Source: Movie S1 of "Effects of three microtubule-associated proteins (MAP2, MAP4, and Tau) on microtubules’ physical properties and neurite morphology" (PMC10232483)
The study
The authors add microtubule-binding fragments of MAP2, MAP4 or tau to purified microtubules and compare their shape and mechanical properties. They also express the full-length proteins in human neuroblastoma cells. One in vitro test uses hydrodynamic flow to bend bunched microtubules into so-called teardrop patterns, whose head region is then measured.

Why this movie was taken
It illustrates the teardrop assay in the control condition, with no MAP fragment added. There are no cells: the sample is 135 µM microtubules polymerised from porcine brain tubulin and stabilised with taxol. A fraction of the tubulin carries a green dye (DyLight488 in the legend, HiLyte Fluor 488 in the methods), shown in grey; brighter means more labelled microtubules in view. Single panel, fluorescence microscope, 100× objective, 25 °C. 37 frames over 180 s, about 5 s apart; no clock is printed. Scale bar 10 µm.

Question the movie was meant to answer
How do the shape and arrangement of the bunched microtubules change over time in this assay?

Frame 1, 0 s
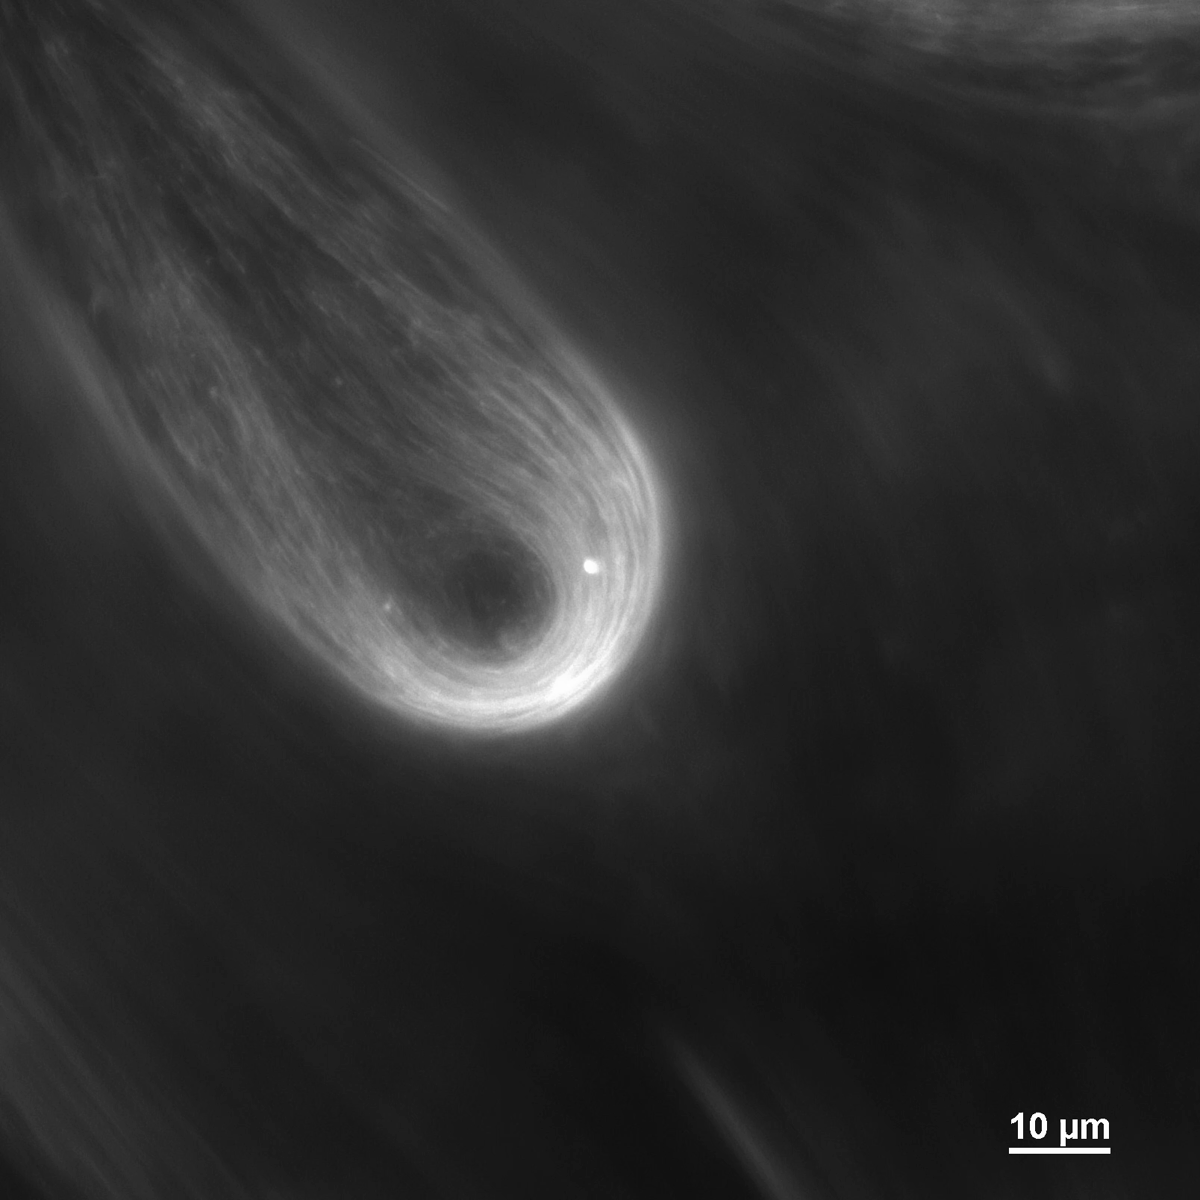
The system is a dense suspension of taxol-stabilised microtubules, stiff hollow tubes about 25 nm wide built from tubulin dimers. With no cells, no motors and no MAP fragment, and with taxol suppressing growth and shrinkage, their shape should depend mainly on elasticity, friction and crowding between neighbours, and fluid drag. Microtubules have persistence lengths of hundreds of micrometres to millimetres in other work, so thermal motion alone hardly curves them at this scale. In earlier work without MAPs or motors, concentrated microtubules formed parallel bundles, and flow across these folded them into teardrops (PMC4379470). The assay asks how tightly this bunch bends and, in this movie, whether the bend holds or relaxes without MAPs.

The bunch is already folded into a teardrop: microtubules run down one flank, turn around a rounded head and return along the other, as fine striations following the curve show. The outer head is roughly 40 µm across, around a microtubule-poor core about 10 µm wide. Labelled microtubules are most concentrated along the outer bend, probably because they are packed or stacked there, and spread more loosely toward the tail. The innermost ones turn at a radius near 5 µm, within the 5–10 µm range where single microtubules begin to soften (PMC6053307), and avoid a sharper turn, consistent with a bending cost. The compact bright spot is probably a tubulin aggregate and may serve as a motion tracer. One frame cannot show whether flow is still acting.

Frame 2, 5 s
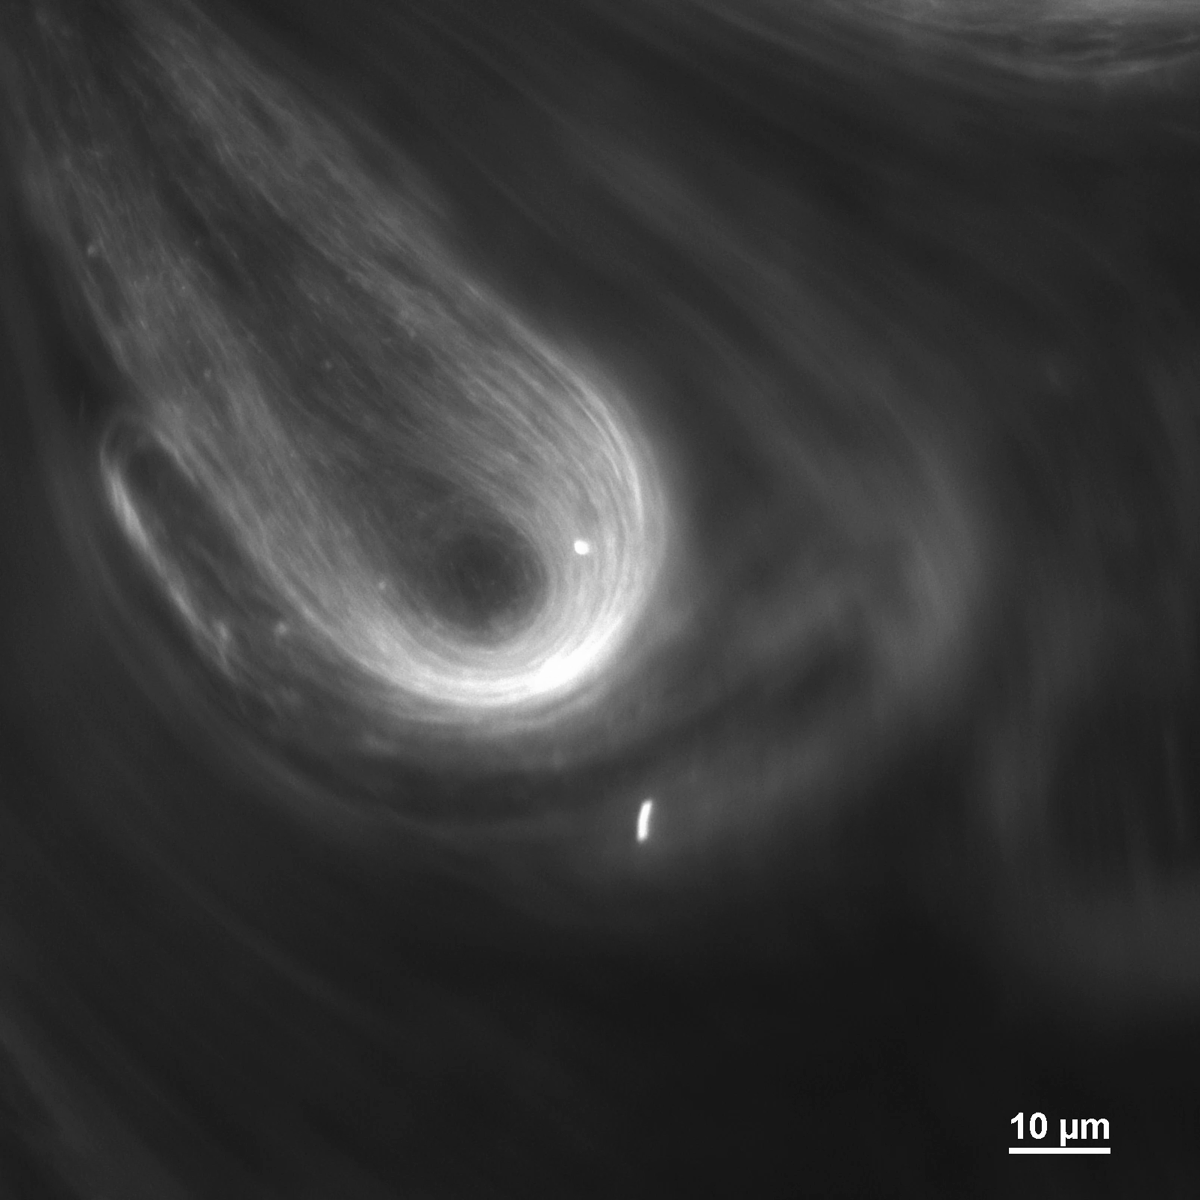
Flow is still reshaping the suspension, while the folded bunch holds together and moves almost as one body. The head, its microtubule-poor core and the bright aggregate all shift about 2 µm back toward the tail, and the aggregate keeps its place among the curved striations. The bend therefore neither opens nor tightens clearly, and there is little sign of sliding between neighbouring microtubules, probably because crowding and friction couple them.

Outside the head, where little was visible before, looser microtubules now sweep around it in faint, partly out-of-focus arcs. A slender loop has also appeared beside one flank, its turn facing the tail and about 7 µm across, somewhat tighter than the innermost turn of the main head. Flow probably carried these microtubules in and buckled some of them, although material entering from another depth could look similar. A new 4 µm streak below the head may be an aggregate smeared by fast flow during the exposure, or simply a rod-shaped one; the sharp aggregate within the bunch is moving slowly.

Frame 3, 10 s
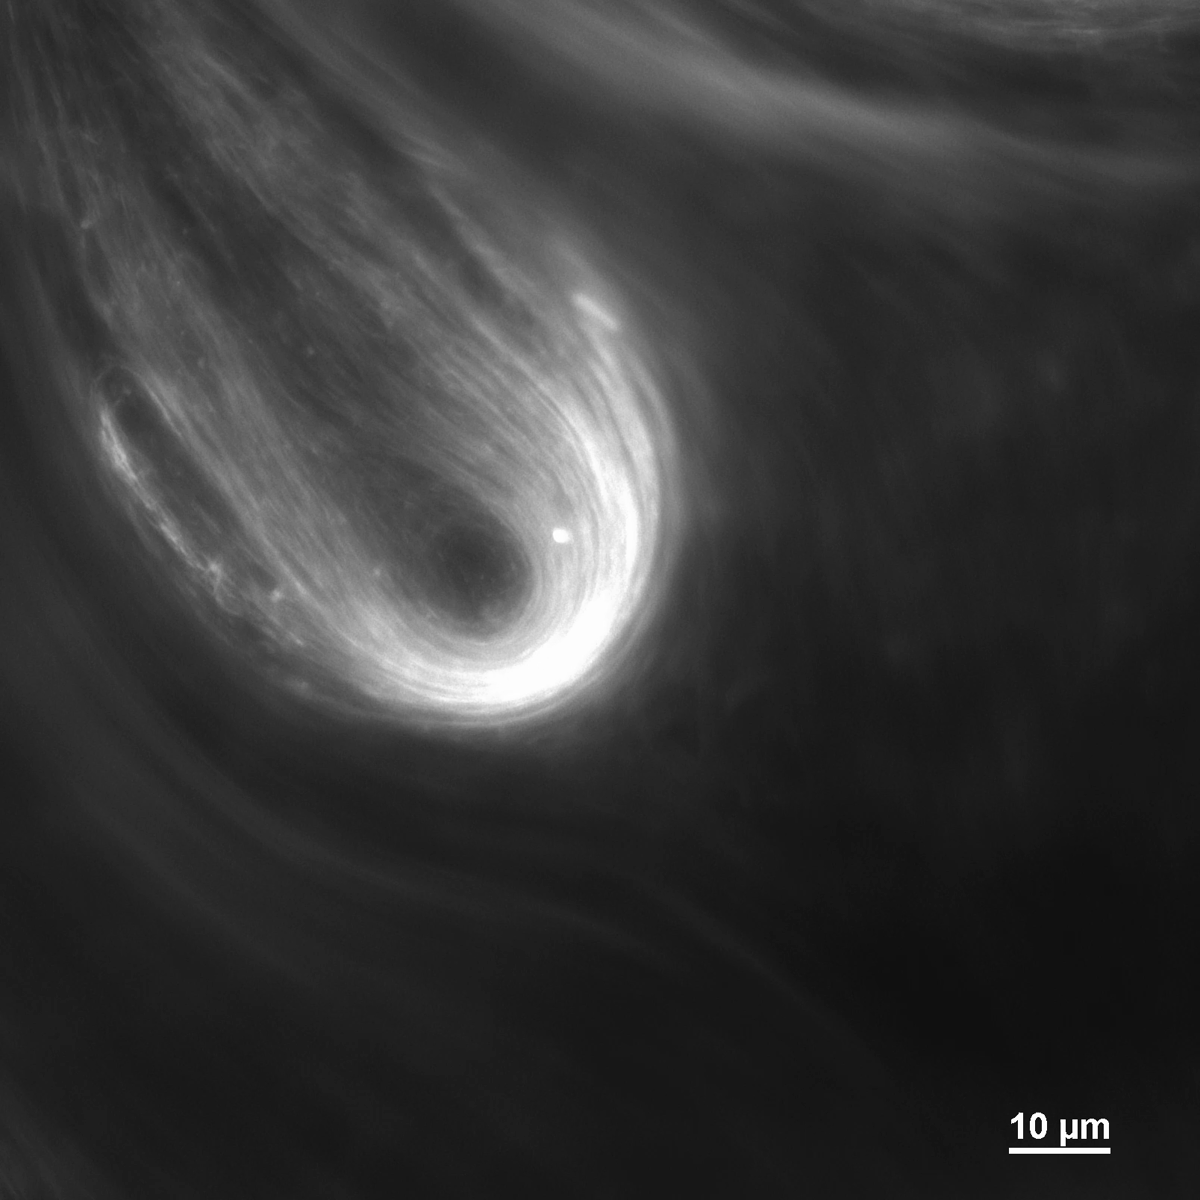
The teardrop is gaining microtubules on its outside and its packed interior is being squeezed sideways. Flow is probably sweeping the loose arcs ahead of the head against the bend, where they align and pack as extra layers. Those arcs have largely disappeared, while the outer bend is brighter and its wall has thickened by about 2 µm on the side carrying the aggregate; a broad hazy band beyond that flank shows that more material is still passing. The bunch no longer moves as one body: the flank with the aggregate shifts 2–3 µm across the fold and the opposite flank well under 1 µm, so the aggregate and a small spot beyond the core close from about 20 to 18 µm apart. The inner turn has therefore tightened slightly, probably because flow presses the incoming layers onto the head. Material stacking in depth or coming into focus could contribute to the thicker wall.

The slender loop shifts toward the tail and its outer strand becomes crinkled, probably by buckling under end-on compression. The streak below the head is gone; a similar, blurrier one now lies along the outer flank, parallel to the microtubules. It may be the same aggregate carried around the head at about 10 µm/s or more, fast enough for motion during the exposure to draw it out, or another rod-shaped one.

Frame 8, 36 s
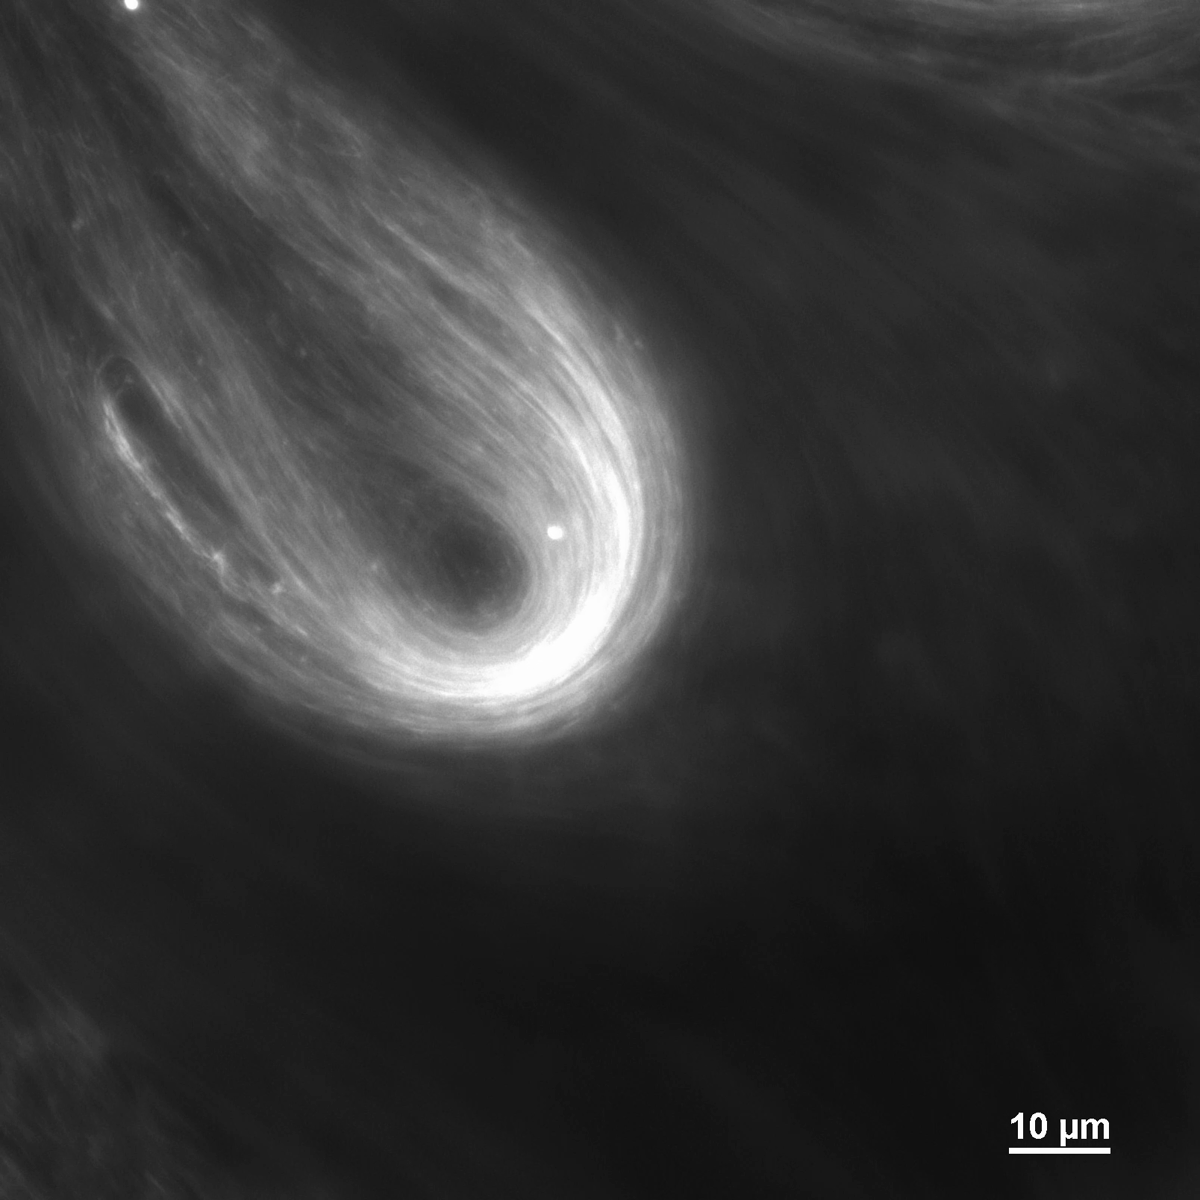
The packed bunch is locking into place while looser microtubules keep drifting past it. A second bright aggregate reports this capture: it moves tailward along the far flank about 10 µm between 15 and 21 s, 3 µm in the next step and barely at all by 36 s, near the edge of the view. Beyond the head, faint striations differ in every frame, so this slowing belongs to the flank and does not show that the surrounding flow has stopped, although less material crosses the view than in the first 10 s. The head's own aggregate has shifted under 1 µm since 10 s, and the spots on either side of the core are only about 0.4 µm closer. The earlier squeeze is thus nearly over and is not reversed. Crowding, friction and perhaps attachment to surrounding material probably hold the microtubules against their elastic recoil.

Loose microtubules still join the outside, forming a fainter sheath that pushes the head's edge out by about 2 µm and wraps the slender loop, which remains crinkled and narrows slightly. Settling into focus could contribute.

The second aggregate appears compact as it slows, so the streak at 10 s may have been this particle smeared by fast flow, though its identity is unproven.

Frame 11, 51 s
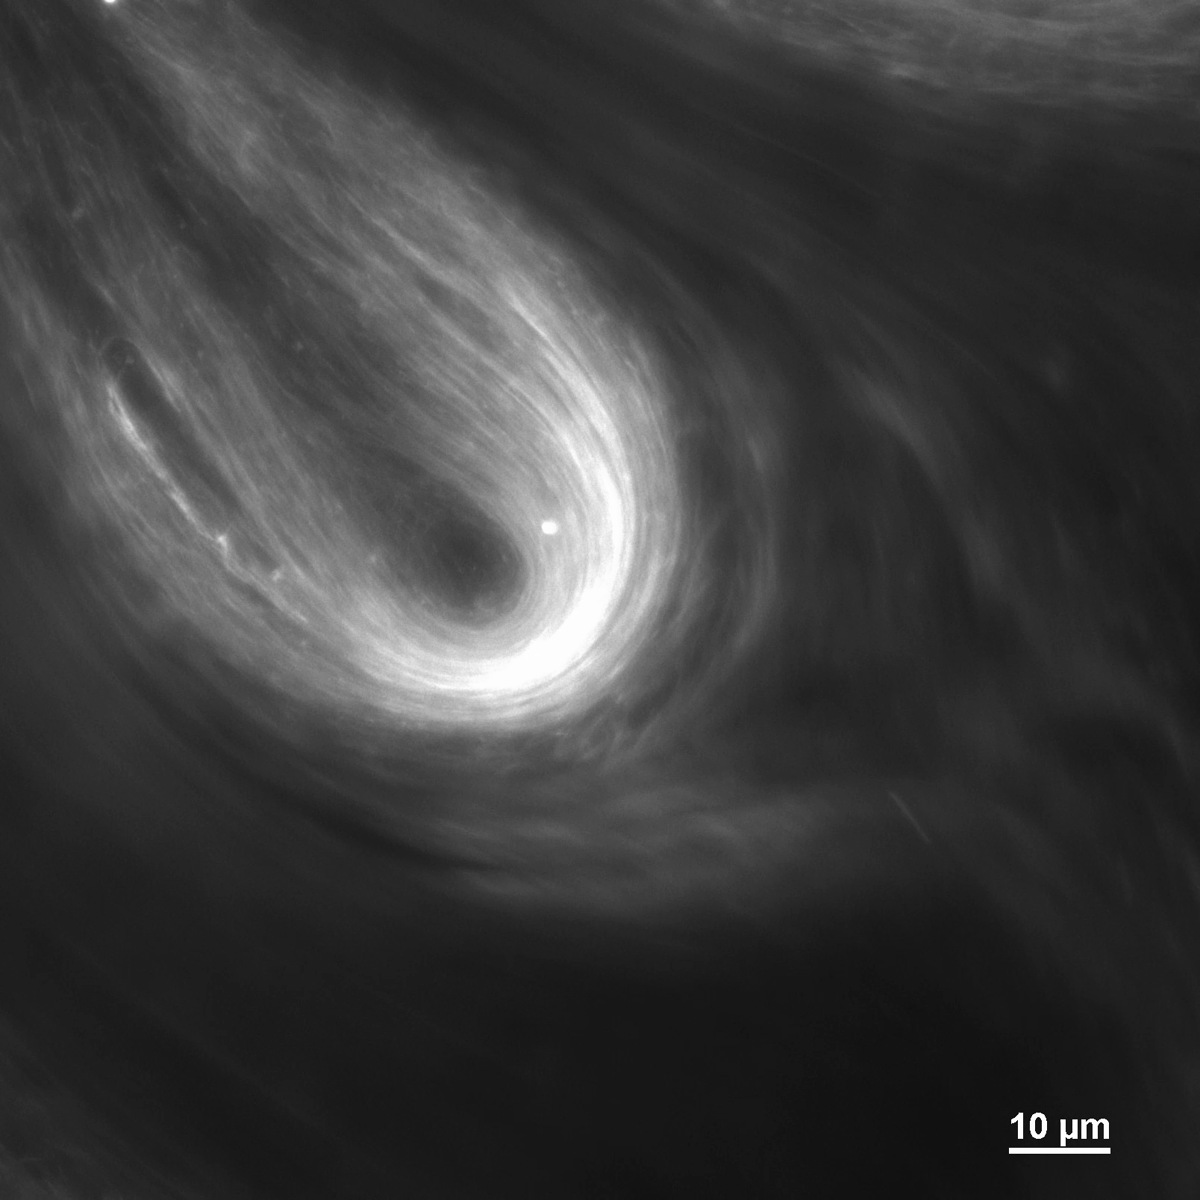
A new pulse of loose microtubules is flowing past the fold, while the packed bunch itself nearly stands still. Hazy microtubule bands cross ahead of the head at 41 s and are replaced by faint arcs by 46 s. By 51 s clearer arcs curve around the head about 8 µm beyond its edge, and a broad band lies ahead of it. Incoming microtubules are probably being swept against the fold and bent around it as an obstacle, though some may have drifted into focus. A second bunch, across the gap from the far flank, brightens and advances about 6 µm between 41 and 51 s, so the same supply probably feeds both.

Just outside the bend, some of this material is wavy and tangled, probably buckled as flow pushes it against the stiffer bunch. These microtubules remain separated from the head by darker gaps, so they have not yet packed into it.

The bunch largely resists: its aggregate moves under 1 µm tailward along with the bend, and the core and crinkled loop keep their general shapes. Both are squeezed a little, by about 0.5 µm across the core and nearly 1 µm across the loop, probably under the load of the incoming material. Dense side-by-side packing probably shares the load and limits sliding, even without MAPs.

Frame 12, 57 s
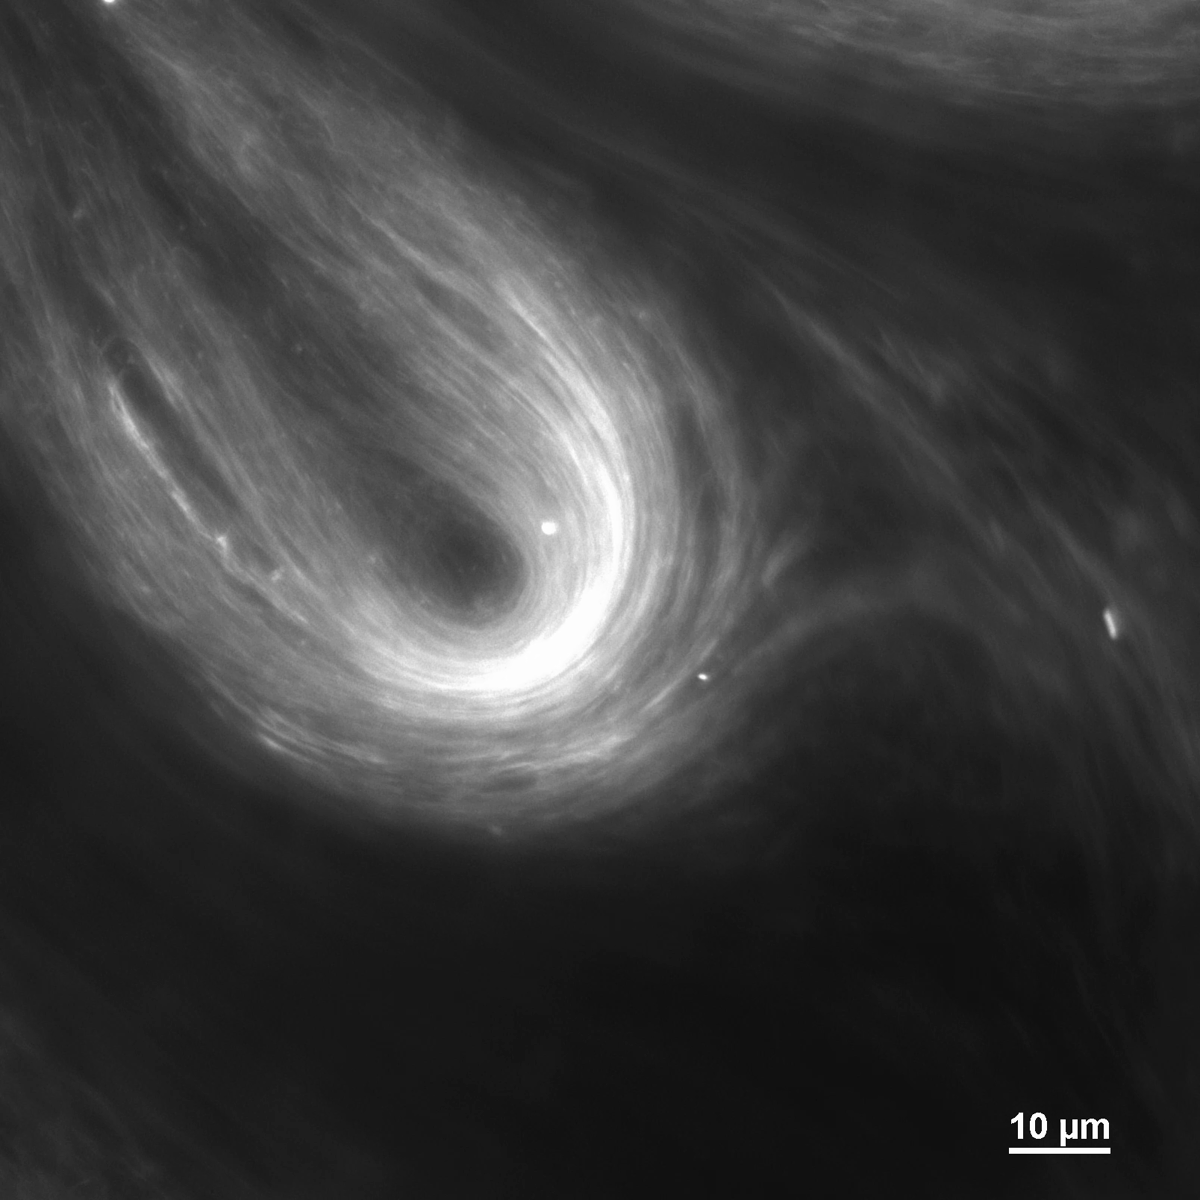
The fold has captured much of the loose material that was still separate at 51 s, growing outward without being reshaped inside. Within about 6 s, the sheath around the bend extends roughly 4 to 8 µm farther out, the darker gap fills with curved striations, and the hazy band ahead of the head disappears. The wavy tangle is replaced by smoother layers, probably because flow draws its microtubules taut and aligns them along the bend. Small lens-shaped voids and a dimmer signal suggest looser packing than in the head. Some material may also have come into focus.

The outer layers turn on a wider radius, so they need less bending energy. The head's aggregate, core and crinkled loop barely move, so the addition does not visibly squeeze the inner turn.

Farther ahead, a faint arched strand seems to link the sheath to a stream of microtubules passing by, perhaps a bundle caught between the two. New aggregates at the sheath's edge and in that stream suggest transport continues.

